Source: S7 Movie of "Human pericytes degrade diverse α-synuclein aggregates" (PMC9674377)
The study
The authors give fibrillar α-synuclein aggregates, which are linked to Parkinson's disease, to cultured primary human brain pericytes and follow what happens to them by live imaging, immunolabelling and western blot. They also use mixed cultures from surgically removed human brain, containing neurons, astrocytes, microglia and pericytes.

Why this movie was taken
It belongs to the mixed-culture experiments, which ask whether pericytes behave differently when other cell types are present. Fluorescently labelled α-synuclein was added to the medium. Red is the labelled α-synuclein; grey is the transmitted-light image of the cells. Single panel. Labels in the first frame mark two pericytes and two microglia; other cells are not labelled. The printed clock runs from 60:24 to 71:36, read as hours:minutes, so about 8 min per frame over 85 frames. A scale bar is drawn but its length is not given. Unsure: the exact aggregate type (probably Fibrils), the dye, and what time zero is.

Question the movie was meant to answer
In a mixed culture, where is the labelled α-synuclein over time, and does its amount change in pericytes that have microglia nearby?

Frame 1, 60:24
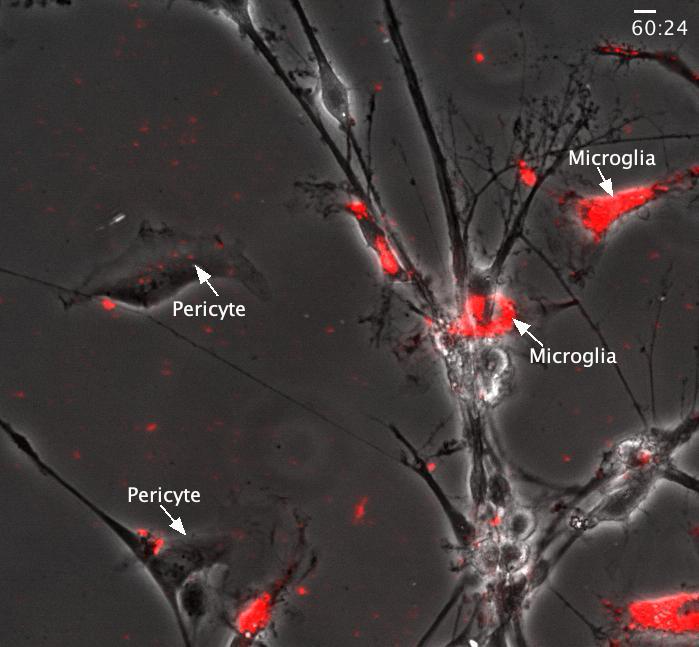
This culture brings together cells that meet α-synuclein in the human brain. Pericytes normally wrap capillaries and help maintain the blood-brain barrier, but here they spread flat on the dish. Microglia, the resident phagocytes, patrol among long, bundled processes and clustered cell bodies that are probably neuronal or astrocytic. In other work, such cells take up α-synuclein aggregates by endocytosis or phagocytosis and send them to lysosomes, where degradation competes with build-up. The experiment asks how that load is shared, and whether it changes in pericytes with microglia nearby.

Uptake is already far advanced and very uneven. Both marked microglia are packed with labelled α-synuclein, one of them lying against the process bundle, and several unmarked bodies are similarly loaded. The upper pericyte carries only scattered puncta, probably endosomes or lysosomes, with a larger deposit at its edge; the lower one has a few clumps beside its thick process. Faint specks on the open substrate suggest that some aggregate remains uncollected. Microglia may have captured more, or pericytes may have degraded or passed on theirs; one frame cannot separate these. The signal follows the dye, which can outlast the protein, and it looks saturated in microglia, so further gain there could be hidden.

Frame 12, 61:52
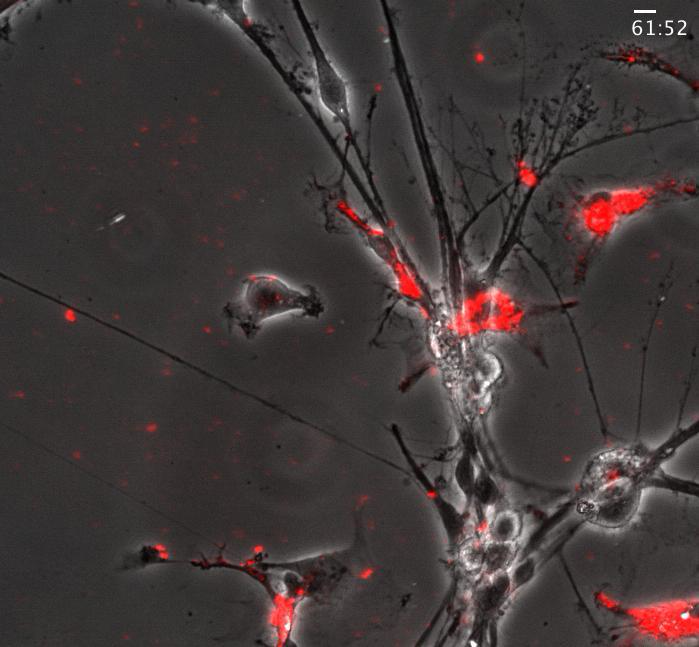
The pericytes are actively remodelling, and their movement changes where α-synuclein lies. The upper pericyte draws out a tail, pulls it in quickly after about 60:56 and contracts into a compact cell, with puncta still inside. The large deposit at its edge stays behind on the thin process crossing there, so it was probably never inside the pericyte, although shedding is possible.

The thick process parts from the lower pericyte at 61:04 and recoils out of view, so it was under tension and may have been another cell's. The clumps at the junction split: some stay on a stranded fragment, the rest ride on the pericyte's edge among dark granules. On its other side the pericyte spreads a thin sheet, probably actin-driven, over a deposit that had lain still. From about 61:20 the deposit moves, and by 61:52 its brighter part lies nearer the cell body; internalization is not shown.

A heavily loaded, probably microglial cell has moved against this pericyte. By 61:36 it sends a thin, labelled process along the pericyte's edge, reaching both the clump there and the stranded fragment, which puts this phagocyte in position to collect aggregate from outside the pericyte. The marked microglia change shape while keeping their load.

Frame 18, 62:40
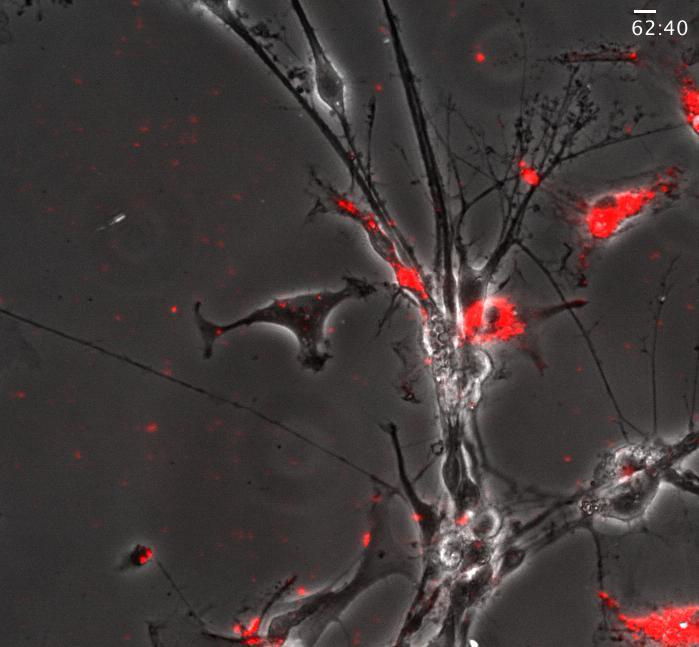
The loaded, probably microglial neighbour takes a clump of α-synuclein from the lower pericyte's edge. Its branched process holds the clump and its dark granules as the pericyte moves off, and by 62:16 the clump sits on the loaded cell, which draws it down against its own body by 62:40. The clump was probably outside the pericyte, so this looks like collection from a surface, with engulfment not yet shown. The same process lets go of the stranded fragment by about 62:00; the fragment rounds up and keeps its clumps. The loaded cell then drifts largely out of view.

The upper pericyte re-extends from its compact shape into three arms, one nearly reaching fine processes beside a heavily loaded cell on the bundle. Its few puncta persist, spaced out through the flattening body, so contraction did not clear them. Its former edge deposit travels along the thin process and leaves the field by 62:32, riding on the surface or inside; lateral sliding of the process could contribute.

The lower pericyte's sheet widens until it reaches the cell cluster by about 62:40. The deposit beneath it moves inward until about 62:08, then back outward along the sheet's edge, so it is probably membrane-attached rather than steadily hauled in. The marked microglia show no visible decrease.

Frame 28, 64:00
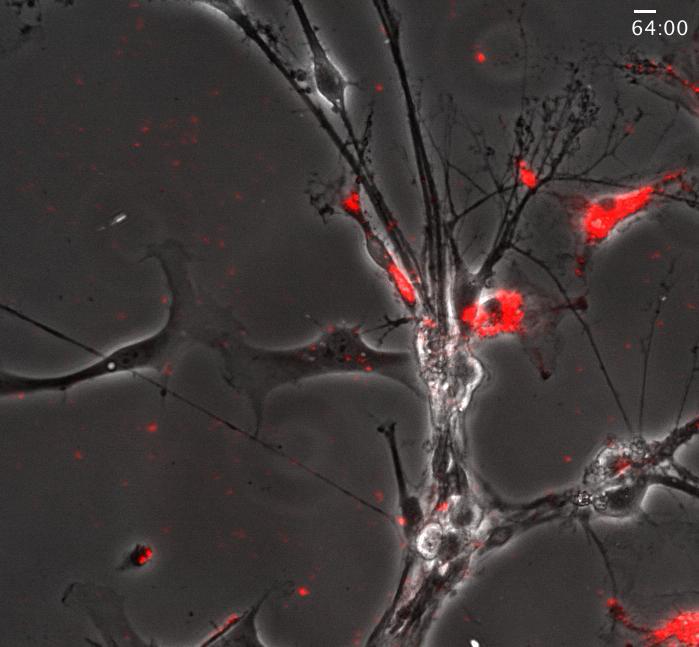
Pericytes keep changing shape and place while their internal α-synuclein stays with them. The upper one stretches its outer arm until about 63:04, pulls it in within a single frame by 63:12, then spreads against the process bundle. Its puncta now lie mostly near the nucleus, as expected of late endosomes or lysosomes, with no clear loss. A faintly labelled, probably microglial tip beside the bundle is lost from view as the pericyte's arm arrives, by retraction or overlap; transfer is not shown.

Another sparsely labelled flat cell, probably a pericyte, crawls in, and its thin sheet meets this pericyte's by 64:00.

The lower pericyte collapses its sheet into a narrow process that reaches the bundle by about 62:56 and carries the edge deposit farthest outward by 63:20. The process then withdraws, and by 63:52 most of the deposit has come back with the retracting edge. The load therefore follows the membrane in both directions, which supports attachment over steady uptake. The stranded fragment and the microglia stay loaded.

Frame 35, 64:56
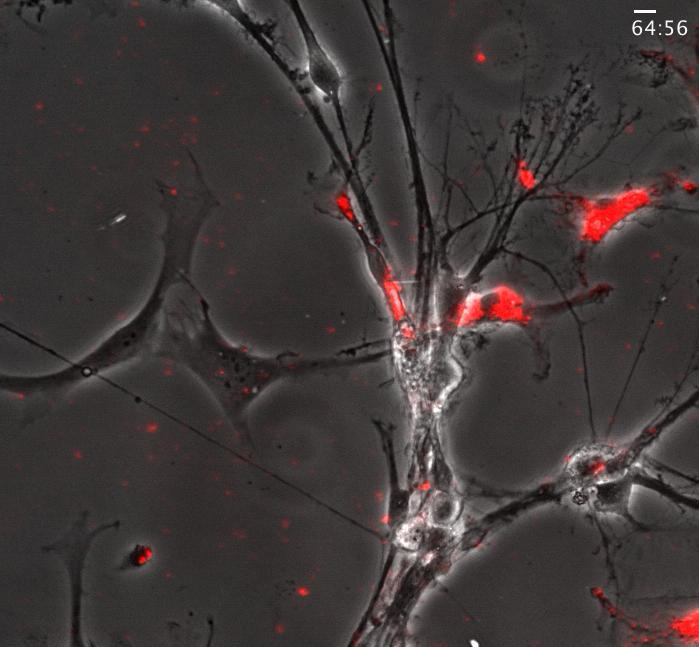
The upper pericyte is exploring the process bundle and probably makes brief contact with the marked microglia beside it. By 64:24 the pericyte body has pulled back toward the incoming flat cell, while its arm stays on the bundle. A thin, dark extension, probably this arm's leading end, emerges on the far side beneath the microglia, nears the microglia's lower process by 64:40 and is gone by 64:48. A faintly labelled strand then links the microglia to the bundle. It could be a microglial process following that path; transfer is not resolved.

The pericyte's puncta travel with its body. Fewer stand out by 64:56, but movement through focus could dim them, so clearance is not established. The microglia stretches a labelled process away from the bundle and remains heavily loaded.

The bundle network shifts toward the pericyte while substrate specks stay put, so it is under tension; pericyte traction may contribute. The lower pericyte's labelled edge leaves view, which is not loss of α-synuclein, and the abandoned fragment keeps its load.

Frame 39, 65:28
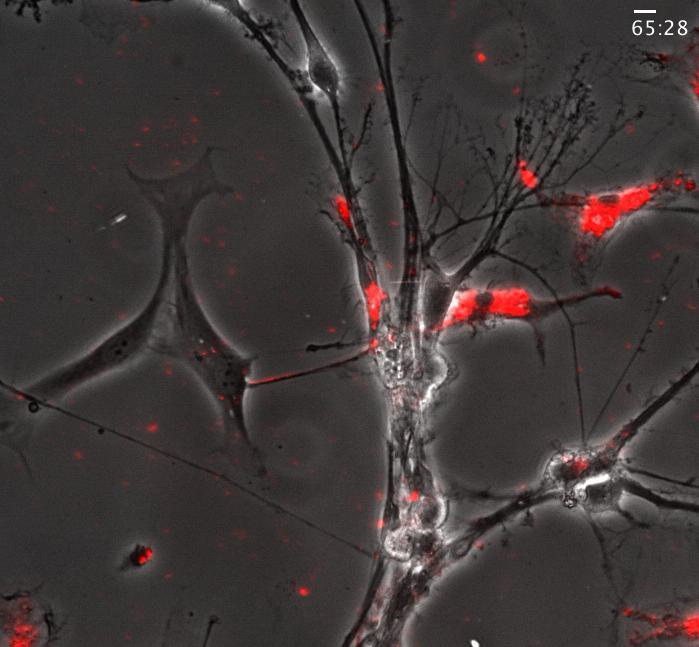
A labelled process reaches out from the bundle and joins it to the upper pericyte, the clearest contact so far between this pericyte and a loaded cell. Faint label leaves the bundle by 65:04; a bright tip stands out beside the pericyte's arm at 65:12 and lies along that arm at 65:20. As the arm pulls back, the label reaches the pericyte's edge, and by 65:28 a taut, labelled thread spans the gap, brightest at the pericyte end. Label spreading outward from the bundle favours a microglial process that extended along the arm or was drawn out with it. A tunnelling-nanotube-like bridge, as described for pericytes in other cultures (PMC5322400), or an aggregate-coated retraction fibre remains possible. The thread could come from the marked microglia or the loaded cell on the near side, and its presence does not show transfer.

The pericyte's perinuclear puncta stand out again from 65:04, so their earlier dimming was probably focus rather than clearance. The neighbouring flat cell releases its rear while a joint lamella fans out away from it. The lower pericyte's process collapses out of view, and a loaded, probably microglial cell enters nearby. The marked microglia stays full, its label excluded from a dark, probably nuclear, area.

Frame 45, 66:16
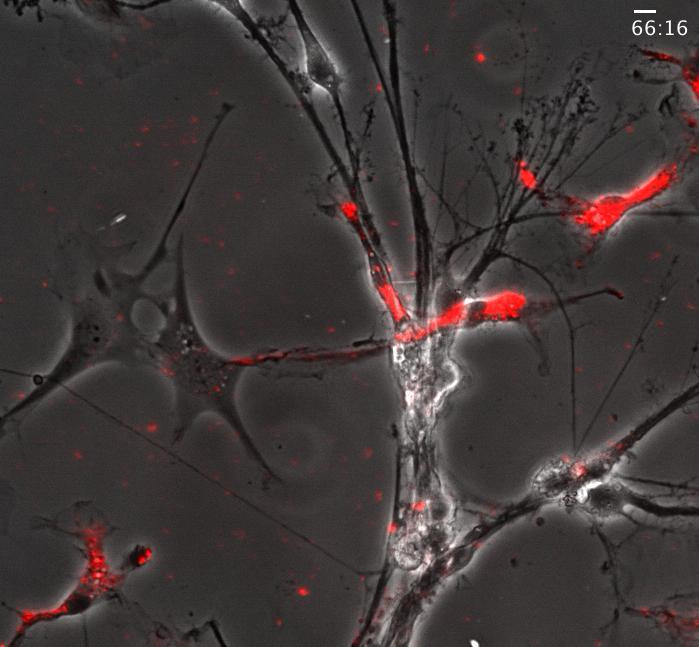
The marked microglia is reaching across the process bundle toward the upper pericyte, so the labelled strand is now more likely a microglial process than a nanotube or coated retraction fibre. The strand broadens and grows ruffled edges from 65:36, while the microglia pushes α-synuclein-filled cytoplasm into the bundle, forming a nearly continuous loaded arm by 66:16. Most of its load stays in the body. The loaded cell on the near side slides down to the same junction, so it could also contribute. Label concentrates where the strand meets the pericyte, but the pericyte's puncta do not clearly change; neither delivery nor removal is shown.

The pericyte and its flat neighbour lose their shared lamella: gaps open between them and a thin tail remains.

A probably microglial cell crawls in, packed with granular label that suggests many endolysosomes, and reaches the stranded fragment by about 66:08. It is the second visit by a loaded cell, after the process that touched the fragment near 61:36. It may be probing debris to engulf, but the fragment still holds its clumps.

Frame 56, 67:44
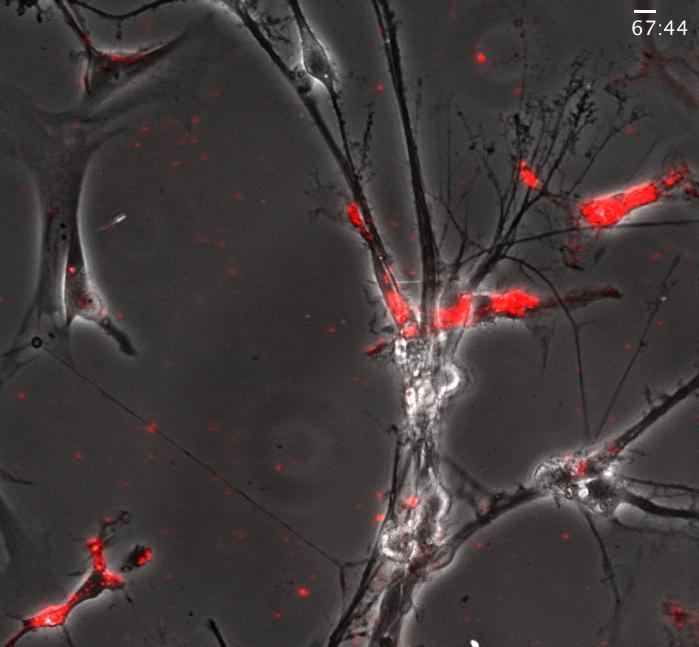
The strand lets go of the upper pericyte, and the break shows that it belonged to the bundle side. The pericyte pulls away at about 66:40 and narrows into a spindle, while the strand stays anchored at the bundle with its bright tip intact. A fine thread still tethers the two and lasts until about 67:36, probably a retraction fibre. The strand holds until 67:12, then collapses to a labelled stub by 67:28 as the marked microglia's arm through the bundle also shortens. This fits a microglial process that kept its load, although the near-side cell could own it.

The pericyte extends a long tip, retracts it by 67:44 and compacts beside its flat neighbour. Its puncta do not clearly change, so about an hour of strand contact brought no resolvable transfer.

A second flat, probably pericyte cell spreads in, meeting the neighbour's sheet by about 67:04. A loaded, probably microglial process drapes along its nuclear region, strongly labelled there by 67:36, so another pericyte-like cell is in close contact; overlap prevents judging delivery.

The granular cell beside the stranded fragment loses its ruffled front, becomes thinly branched and shifts much of its load toward its other end. The fragment keeps its clumps, so probing has not led to engulfment.

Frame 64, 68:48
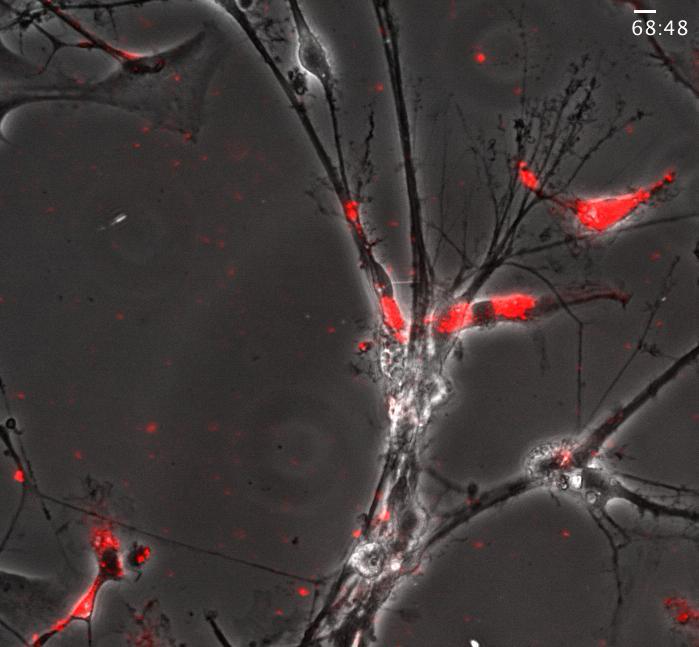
The upper pericyte leaves the shared territory, removing itself from the comparison. It narrows into a spindle at 67:52, still with discrete puncta as bright as before, rounds up at the edge by 68:16 and is then lost from view; its α-synuclein cannot be called cleared. Its flat neighbour goes with it. The second flat, probably pericyte cell remains and fans a broad sheet over speck-bearing substrate, but uptake is not shown. The loaded, probably microglial process still lies along this cell's nuclear region, without resolvable delivery.

The long thread once attached near these cells swings toward the granular cell, its far end dragged along as they retract. A labelled deposit comes into view on a joining process, origin unknown.

The granular, probably microglial cell rebuilds a ruffled front from about 68:24 and moves much of its load, probably endolysosomes, back into it, with a dark, probable nucleus behind. It crowds the stranded fragment, which still keeps its clumps.

The marked microglia on the bundle repeatedly extends and withdraws fine, nearly unlabelled processes, while its load stays in the body on either side of the dark nuclear region. Surveillance thus continues despite heavy loading, without visible loss of α-synuclein.

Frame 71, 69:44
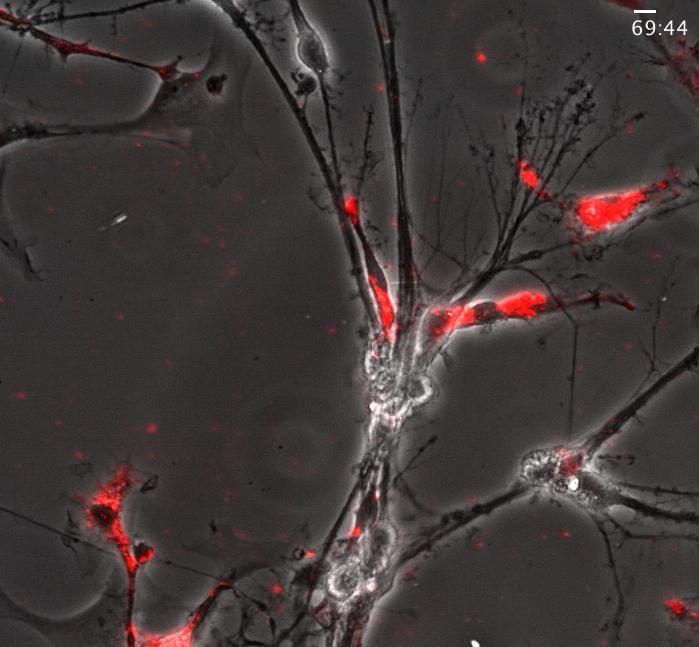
Loaded, probably microglial cells now crowd the stranded fragment. The granular cell shifts sideways until its trailing stalk lies against the fragment by 69:28, while its ruffled, load-filled front keeps probing. The fragment's clumps and the stalk's label now overlap, so neither uptake nor sparing can be judged here.

A second heavily loaded cell enters beneath from about 69:12 and stretches a labelled process with sparsely labelled branches toward the bundle. It meets or overlaps the granular cell's stalk, so transfer cannot be judged. Both lie against a broad flat cell, probably a pericyte or astrocyte, whose nucleus is visible and whose cytoplasm holds little label.

The labelled stub at the bundle lengthens briefly, then draws into the lower end of the near-side loaded cell by about 69:28. This makes that cell a stronger candidate for the earlier strand than I had argued. The marked microglia extends and withdraws two nearly unlabelled ruffles, keeping its load.

The other flat, probably pericyte cell pulls in part of its sheet, leaving substrate specks behind. The loaded process that draped over it has drawn back to a labelled tip at its nuclear end.

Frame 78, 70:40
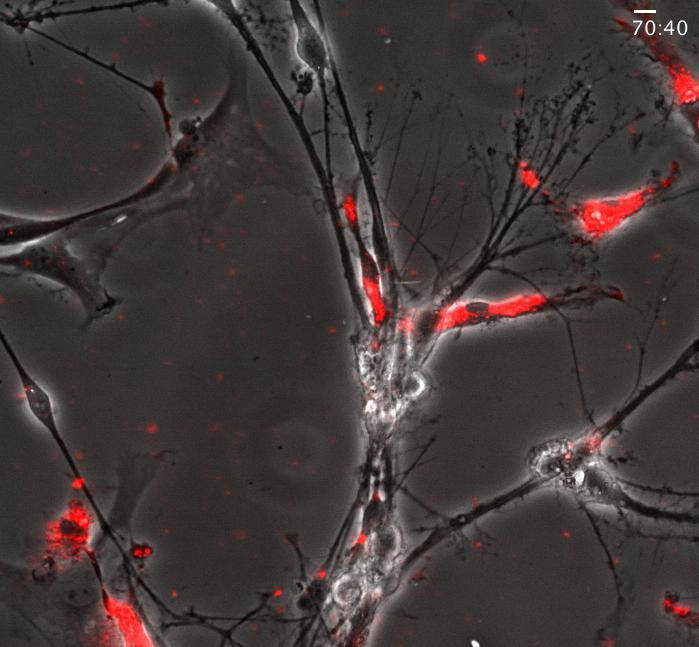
The granular, probably microglial cell abandons the stranded fragment without engulfing it. It draws its loaded front into a thin branched process by 69:52, already leaving the fragment clear, then rounds up, spreads radially and shifts away by 70:40. The fragment keeps both clumps, with no loss of label after the crowding. A thin sheet, probably from a pericyte or astrocyte, now extends beside it.

The second loaded cell withdraws its arm from the bundle and keeps its load. A thin, labelled stalk still joins it to the granular cell. In other cultures microglia share α-synuclein fibrils through such connections (PMC8527836), but both cells here are already full and no directed movement is resolved.

A slender bipolar cell, possibly a neuron, moves in from 70:00 with little internal label. A deposit on its process moves away from the soma until about 70:32, ending beside the granular cell; surface sliding or transport could explain this.

The loaded process at the flat, probably pericyte cell thins to a thread. Its labelled tip lets go by about 70:08, then extends and touches or overlaps that cell again by 70:40. The cell's sparse puncta do not clearly change. The marked microglia stays packed, with new label at its bundle side possibly its own.

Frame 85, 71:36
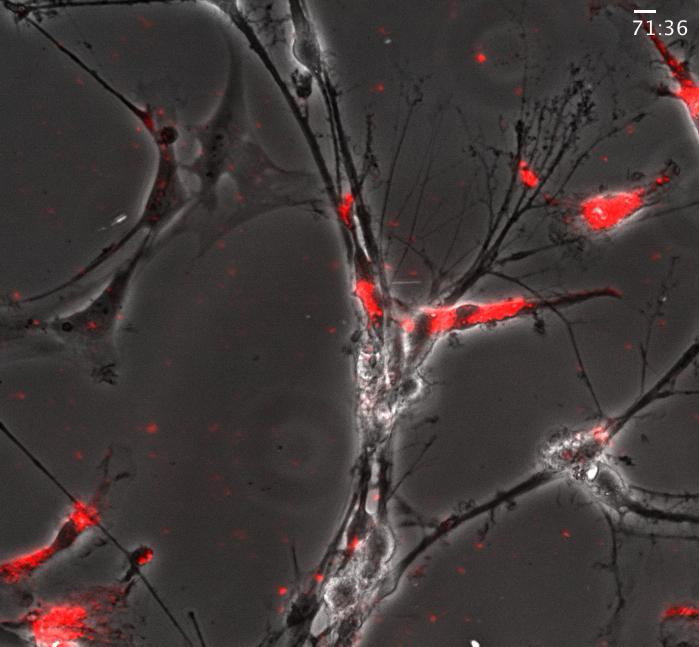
The movie ends with α-synuclein still concentrated in the microglia-like cells and sparse in the pericytes, and this last hour shows no clear clearance or delivery. The granular, probably microglial cell polarizes: from its radial shape it pushes a ruffled front across the bipolar cell's process, carrying granular load in behind it. Its stalk to the second loaded cell thins to a thread at 71:12 and is gone by 71:20, and both stay bright. The stranded fragment keeps its clumps, and the thin sheet beside it narrows and withdraws.

The bipolar cell backs out of view, and its deposit returns toward the soma before leaving with it. This reversal argues against steady outward transport.

The labelled process stays joined to the flat, probably pericyte territory, which separates into a spindle and a broad sheet, so two cells had probably overlapped there. The spindle carries faint label, but it already held discrete puncta at 70:48, so delivery is not resolved. A neighbouring flat cell spreads with discrete puncta retained. The marked microglia remains packed, although saturation and cells leaving view could hide slow changes.

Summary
Microglia and pericytes share this culture's α-synuclein unevenly, and uptake was already advanced at 60:24. The marked microglia are packed with label, whereas pericytes hold sparse puncta, probably endosomes or lysosomes. At 61:04 a taut process parted from the lower pericyte, splitting clumps between a stranded fragment and the pericyte's edge. A loaded, probably microglial neighbour touched both, then carried off the edge clump by 62:16. The lower pericyte also swept a deposit out and back on its edge before leaving view. The upper pericyte contracted, re-extended and reached the process bundle by 64:00. A labelled, probably microglial strand reached it from the bundle by 65:28, was released near 66:40 and collapsed by 67:28 without visible transfer. The pericyte rounded up at the edge by 68:16 and was lost. A granular, probably microglial cell reached the fragment by 66:08, crowded it and left it uneaten by 69:52. At 71:36 the marked microglia remained loaded, and pericyte-like cells that had moved in carried little label.

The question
The movie answers this partly. Location is clear: label is concentrated in microglia-like cells, sparse in pericytes, and present as specks on the substrate (60:24, 64:00, 71:36). A change inside pericytes is not resolved. The upper pericyte keeps a handful of discrete puncta from 60:24 to 68:00; their number falls and recovers with its shape and focus, so there is no sustained loss. Its departure is not clearance. What did change is aggregate at a pericyte's edge: one clump passed to a loaded neighbour (61:36 to 62:40). Microglial signal is partly saturated and the dye may outlast the protein. In the paper's pericyte-only movie of fibrils-110, a few flat cells hold dense perinuclear label at a similar clock time (66:30), more than any pericyte here. That is compatible with microglia taking a larger share, but the aggregate type, display and cells may differ, so a microglial effect is not established.

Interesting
1. Clumps from one junction met different fates. The part on the pericyte's edge was collected by a loaded cell within about 40 minutes, while the part on the fragment stayed for over ten hours (61:04 to 71:36), with steady label whenever it stood clear, despite contact from two loaded cells. The fragment may lack "eat-me" signals, or hold its clumps more firmly. The outcomes are well supported, the cause a guess. Annexin V staining, and fragments offered to loaded and unloaded microglia, would test this.

2. A labelled strand touched the upper pericyte for about an hour, then let go with its tip still labelled (65:28 to 66:40). Contact may be sensing rather than cargo exchange. I am moderately confident that it was microglial, because label spread outward from the bundle, but not sure which cell owned it. Cell-specific membrane markers and photoconvertible α-synuclein would show ownership and transfer.

3. The lower pericyte's edge deposit moved inward, outward and inward again (61:20 to 63:52), and one on a bipolar cell also reversed. Large aggregates may sit on the membrane and resist uptake. Confidence is moderate; extracellular dye quenching, pH-sensitive label and heparinase would test it.

